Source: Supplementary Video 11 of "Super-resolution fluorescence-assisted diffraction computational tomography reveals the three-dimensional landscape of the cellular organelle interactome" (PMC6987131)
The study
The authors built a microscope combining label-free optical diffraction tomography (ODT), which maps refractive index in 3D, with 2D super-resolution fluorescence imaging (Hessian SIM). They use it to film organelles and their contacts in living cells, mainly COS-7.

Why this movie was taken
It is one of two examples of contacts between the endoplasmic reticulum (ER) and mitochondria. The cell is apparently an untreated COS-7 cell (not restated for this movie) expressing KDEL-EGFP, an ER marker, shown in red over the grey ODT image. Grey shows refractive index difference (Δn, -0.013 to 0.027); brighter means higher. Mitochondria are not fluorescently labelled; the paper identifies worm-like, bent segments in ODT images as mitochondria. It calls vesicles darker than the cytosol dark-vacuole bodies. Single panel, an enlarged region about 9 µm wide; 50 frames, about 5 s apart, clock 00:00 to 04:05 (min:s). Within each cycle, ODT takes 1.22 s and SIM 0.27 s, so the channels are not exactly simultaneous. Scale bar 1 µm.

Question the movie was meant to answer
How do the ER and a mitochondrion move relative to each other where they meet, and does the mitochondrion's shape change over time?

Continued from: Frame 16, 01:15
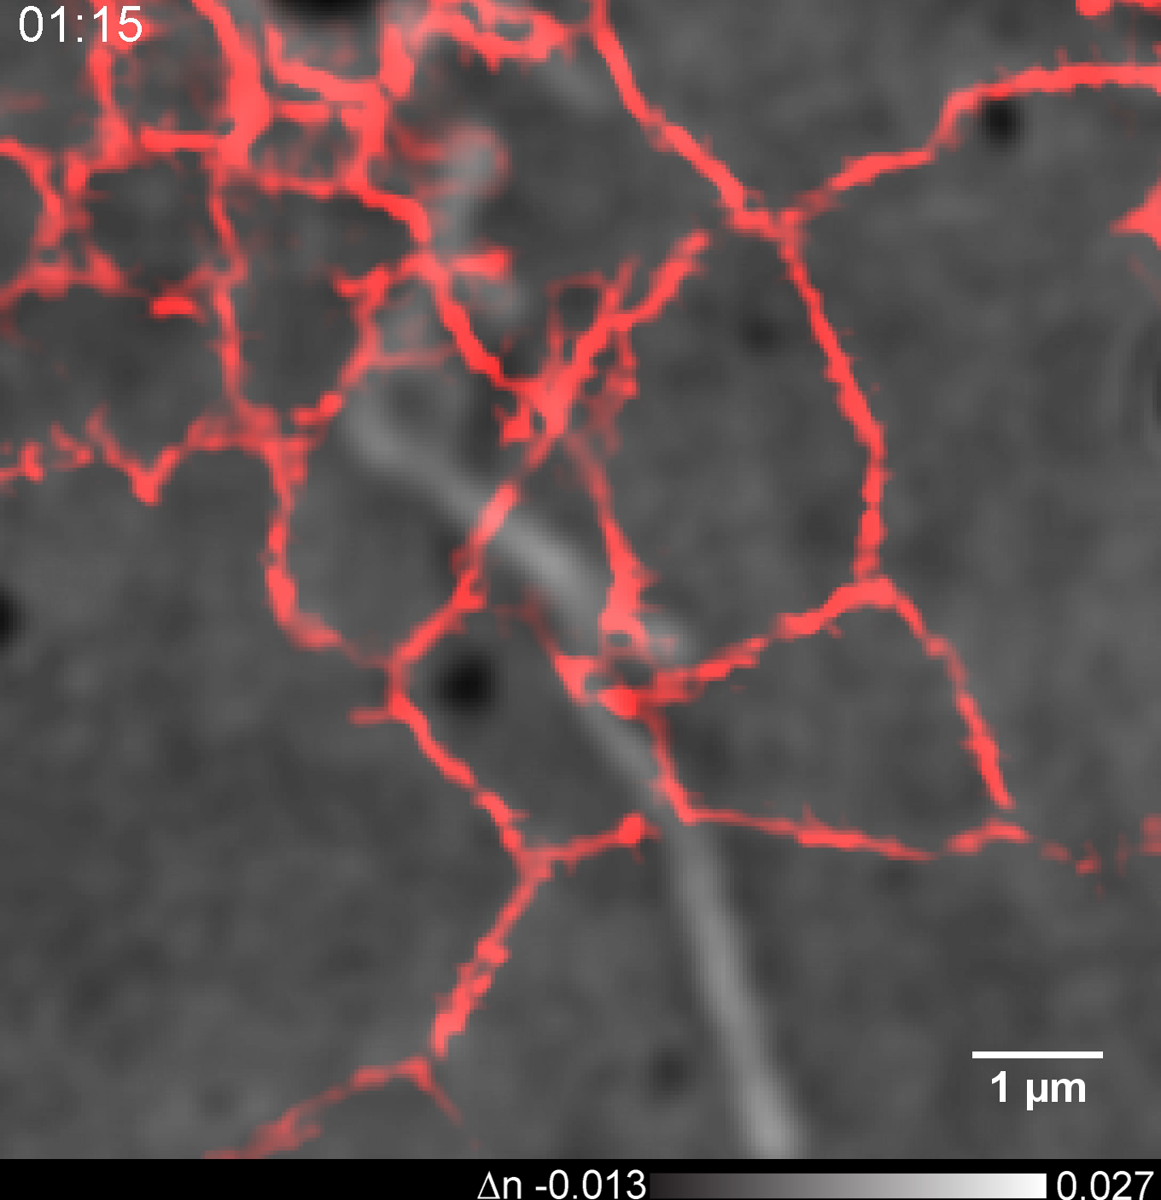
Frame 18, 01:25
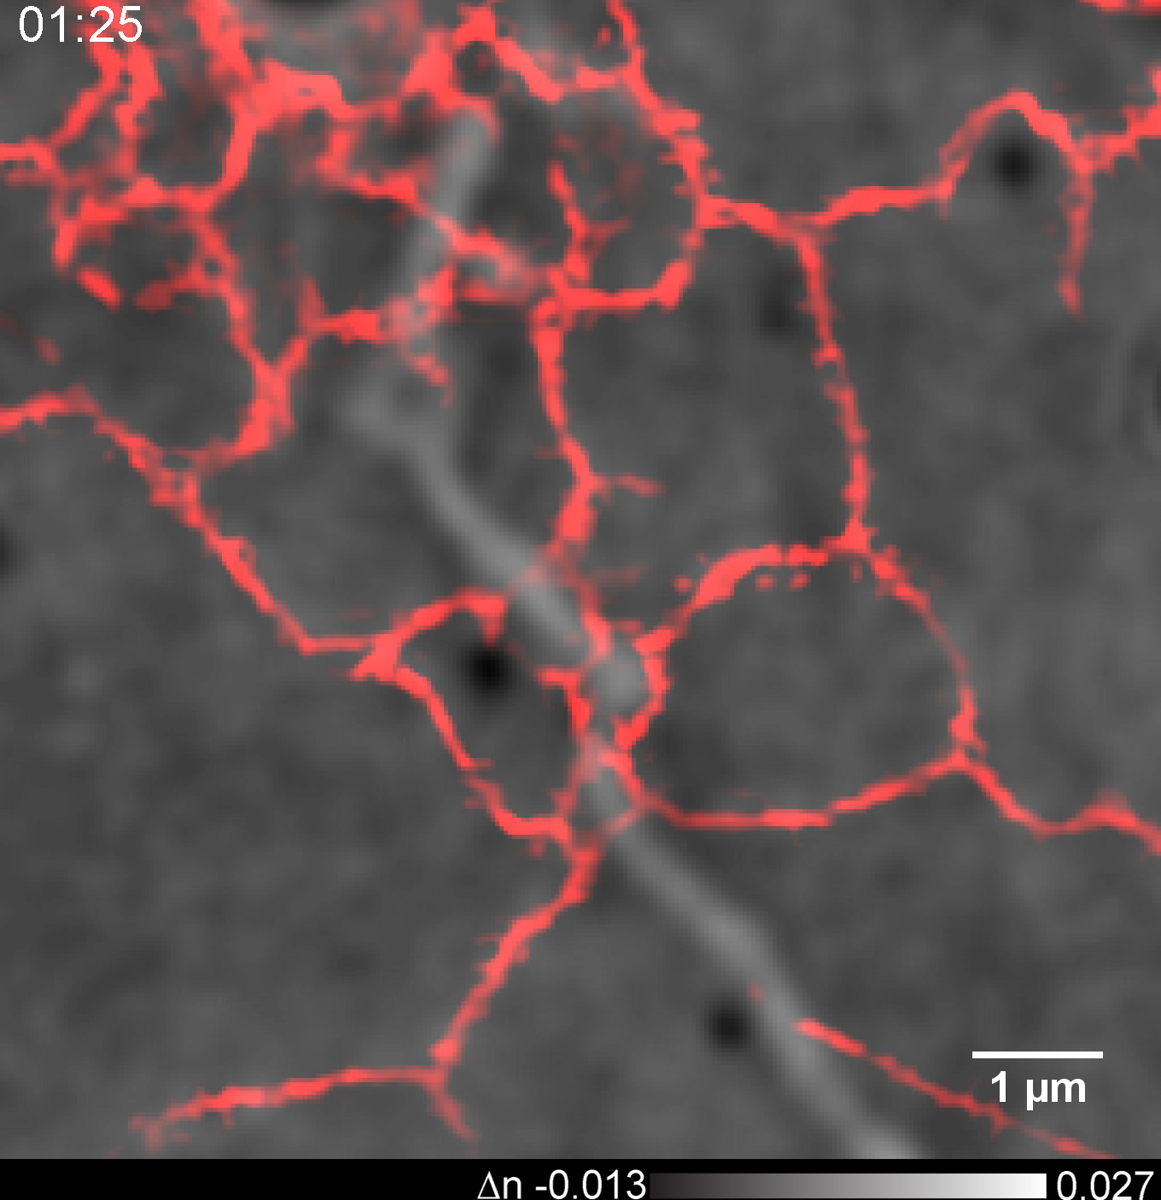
The mitochondrion straightens at its upper junction, and the ER closes in on the side branch. By 01:20 the upper rod leads almost straight through an ER junction into the loop, with its side arm still beside it. The loop shrinks to about 0.6 µm between rims, leaving by 01:25 a kinked corner around a small low-index centre. That fits a curled tubule tightening or tilting better than a swelling. ER still caps the rod's far end, though the hoop there has been remodelled.

The side branch shortens into a rounded knob, now nearly in line between the upper and lower shafts. ER tubules flank it on both sides, making this the most persistent contact. A narrow, ER-crossed stretch joins it to the lower shaft; this could be a constriction, or overlap of two ends. It remains slightly denser than cytosol, so no division is visible.

The lower shaft swings faster after 01:20, its far part shifting over half a micrometre in 5 s, probably under motor pull. A new straight ER tubule reaches it by 01:25, while a dark-vacuole body comes to lie close beside it.

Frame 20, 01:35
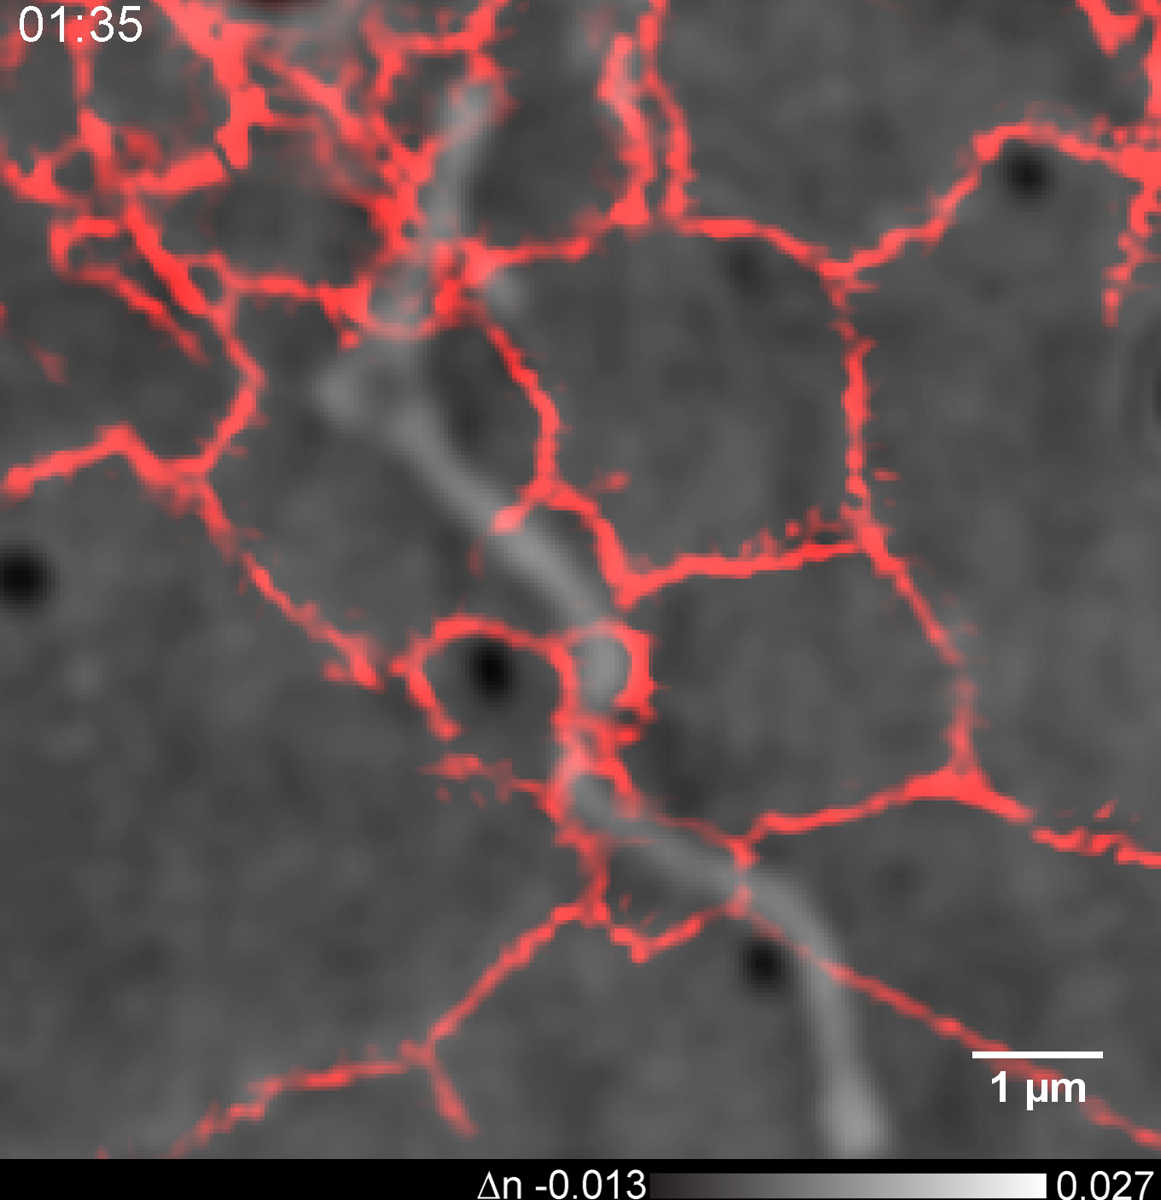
The mitochondrion's lower shaft buckles while its ER connections are rebuilt. Between 01:25 and 01:35 its middle bows sideways by about 0.7 µm, but the far part stays near its earlier place and turns down toward a thicker end. Opposing forces along the shaft, such as uneven motor pull against an anchored stretch, would fit. By 01:30 the straight ER tubule crosses the shaft and joins the side-branch network, and by 01:35 a new ER junction sits near the bend. The neighbouring dark-vacuole body shifts about half a micrometre with the bowing shaft, from coupling or shared drag.

The side-branch knob now continues smoothly from the upper shaft, so it may be that shaft's end rather than a branch. ER wraps it and its narrow link to the lower shaft. Beneath the ER that link is a dim neck, still denser than cytosol, so the two shafts read as joined, though abutting ends would look alike. The upper loop reopens slightly into a small triangle, and an ER ring encircles the rod's junction with it. The ER around the other dark-vacuole body opens by 01:35, while that body barely moves.

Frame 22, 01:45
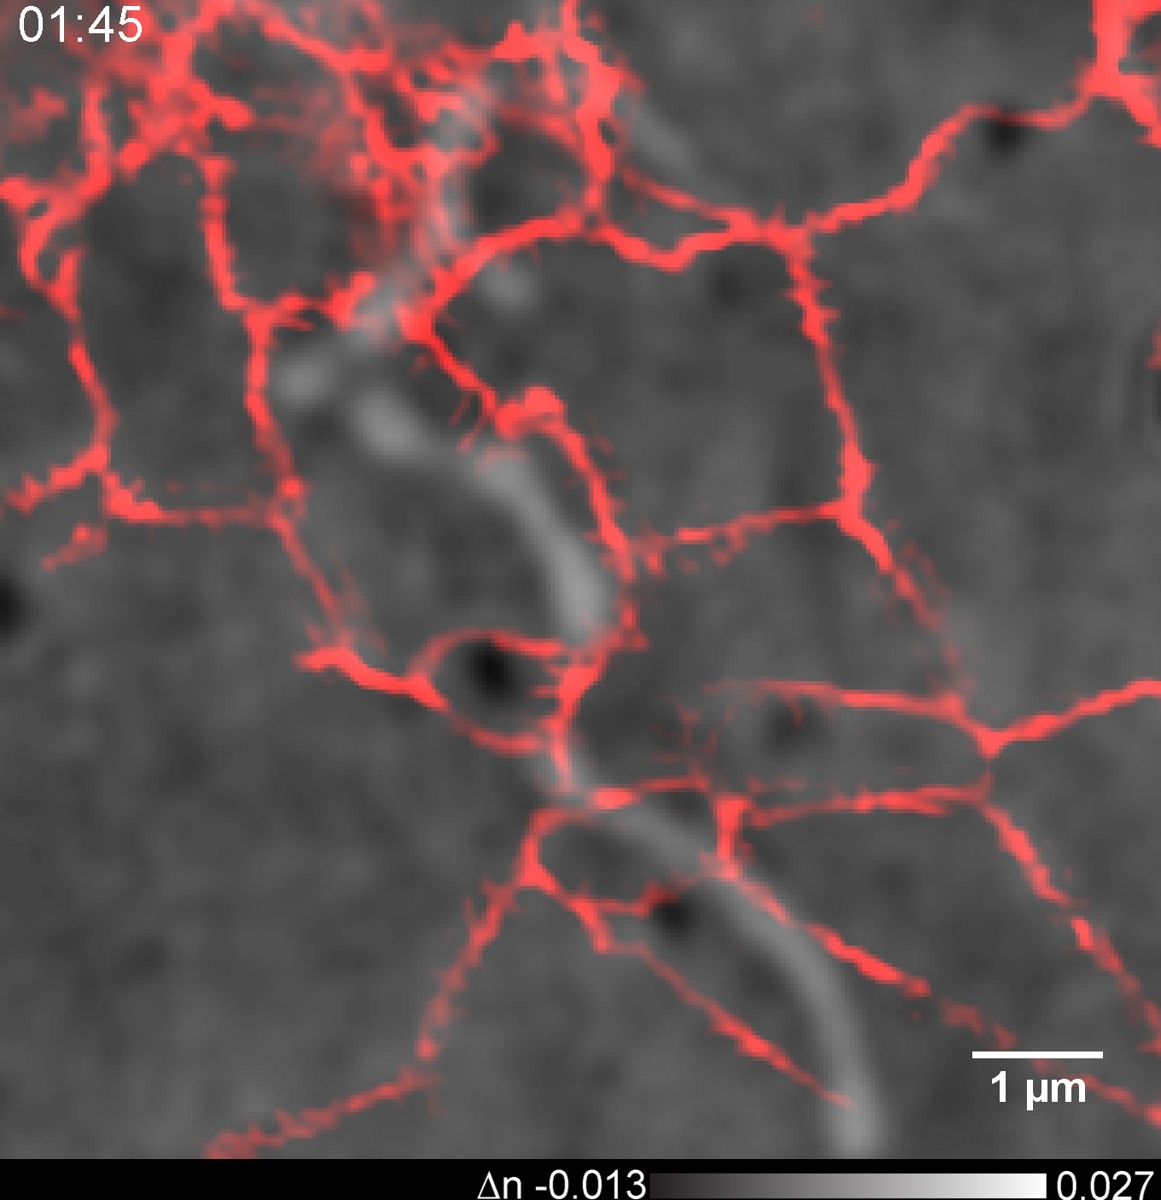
The mitochondrion parts at its ER-wrapped neck between 01:40 and 01:45, the best candidate for division in the movie so far. At 01:40 the neck is still denser than cytosol; by 01:45 its signal has fallen to cytosol level. The upper shaft's end rounds up, becomes denser and draws back about 0.4 µm, leaving mainly an ER tubule across the gap. Recoil after a stretched neck gives way would fit. In other COS-7 cells, pulling on mitochondrial tubules causes fission where ER tubules wrap them (PMC10998583). Two ends that had only abutted or overlapped could also part like this, and no fission protein is labelled.

The upper loop also opens: the upper shaft ends bluntly about 0.3 µm from a small knob still joined to the rod, with the ER junction beside this gap rather than across it. Faint signal remains between them, so uncurling is as likely as a break.

ER runs beside the upper shaft as it bows, while the crossing on the lower shaft persists. After 01:40 a new ER tubule reaches the lower shaft, about 2 µm in 5 s, a speed plausible for microtubule-based extension. The dark-vacuole body near that shaft moves about 0.7 µm away from its earlier spot, so its earlier co-movement was probably not firm attachment. ER re-encloses the other, nearly stationary body.

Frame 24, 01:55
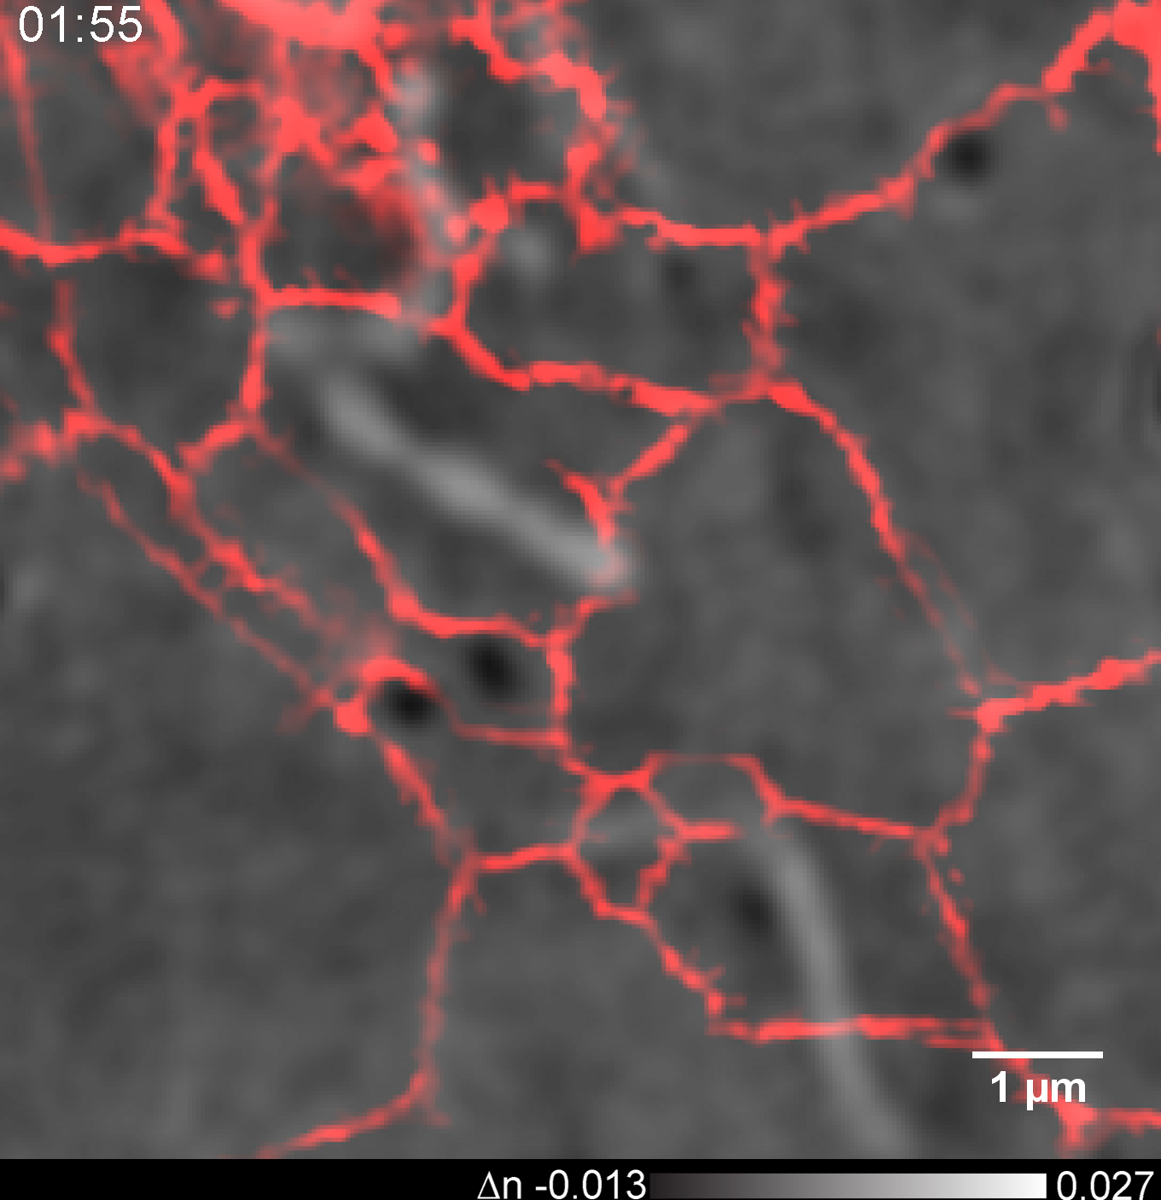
The two mitochondrial shafts now move apart, as expected of separate ends after the neck is lost. The upper shaft straightens as its lower end draws back another half micrometre, and an ER tubule bends to stay at that end throughout, the best support here for a tether. The lower shaft swings the other way, mostly after 01:50. Its upper part is reduced by 01:55 to a thin, faint tail over 1 µm long that runs sideways through a small new ER polygon, not toward the upper shaft; between the shafts the signal is at cytosol level.

At the upper site, the gap I treated as possible division closes to a faint hook under an ER tubule, which favours a curled tubule or abutting ends over completed fission.

The ER tubule that reached the lower shaft crosses it by 01:50 and joins the network beyond, probably by fusion, becoming a strong bridge by 01:55. The nearby dark-vacuole body again shifts with the shaft, about 0.6 µm, reviving weak coupling or shared drag. By 01:50 a second body lies beside the ER-ringed one, and it has moved almost 0.4 µm farther off by 01:55; it may have split from its neighbour or come into focus.

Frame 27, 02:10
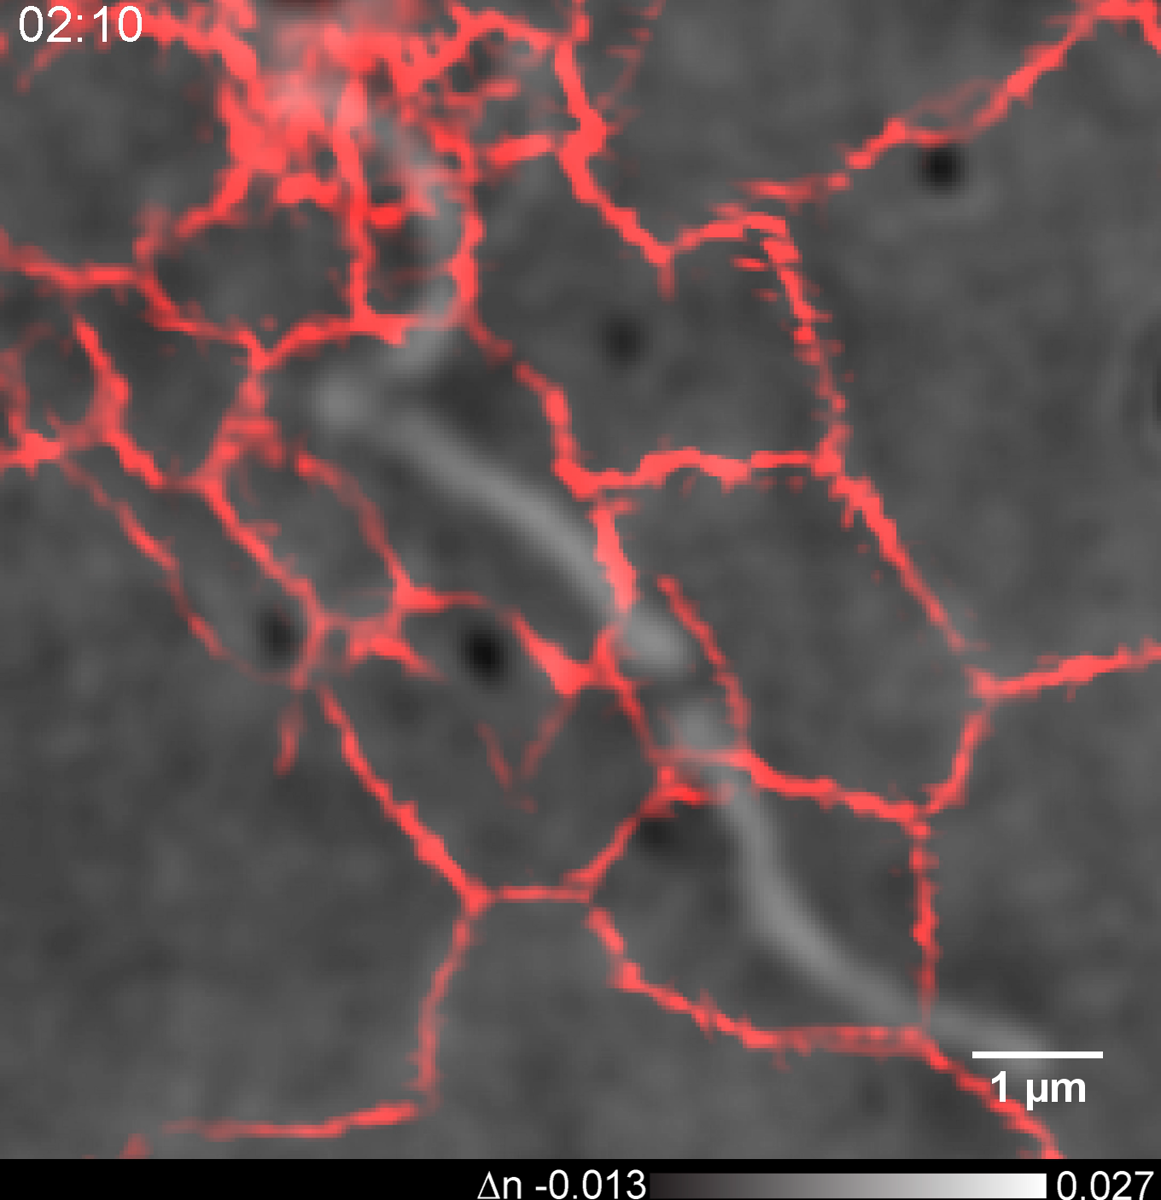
The lower mitochondrion slides as a unit, showing most clearly so far that the two shafts have separate ends. By 02:00 its far end has pulled back at least 1.2 µm, and its thin upper end lies beside the upper shaft's tip, overlapping it. It then reverses, moving roughly 1 µm per 5 s at nearly constant length of about 3.5–4 µm, which points to motor-driven transport rather than growth. By 02:10 the ends meet almost tip to tip across a gap at cytosol level; fusion is not shown.

ER stays on the upper shaft's end as it advances about 0.7 µm, supporting a tether there. A short, free-ended ER tubule appears along the lower shaft's upper end by 02:05 but stays behind as the shaft retreats, while the lower ER bridge is left and then crossed again; these contacts look transient.

The upper rod again joins the shaft through a sharp bend, favouring one folded mitochondrion. The dark-vacuole body near the lower shaft does not follow the reversal, weakening the coupling I suggested. The second body beside the ER-ringed one travels on, more than 1 µm in 15 s.

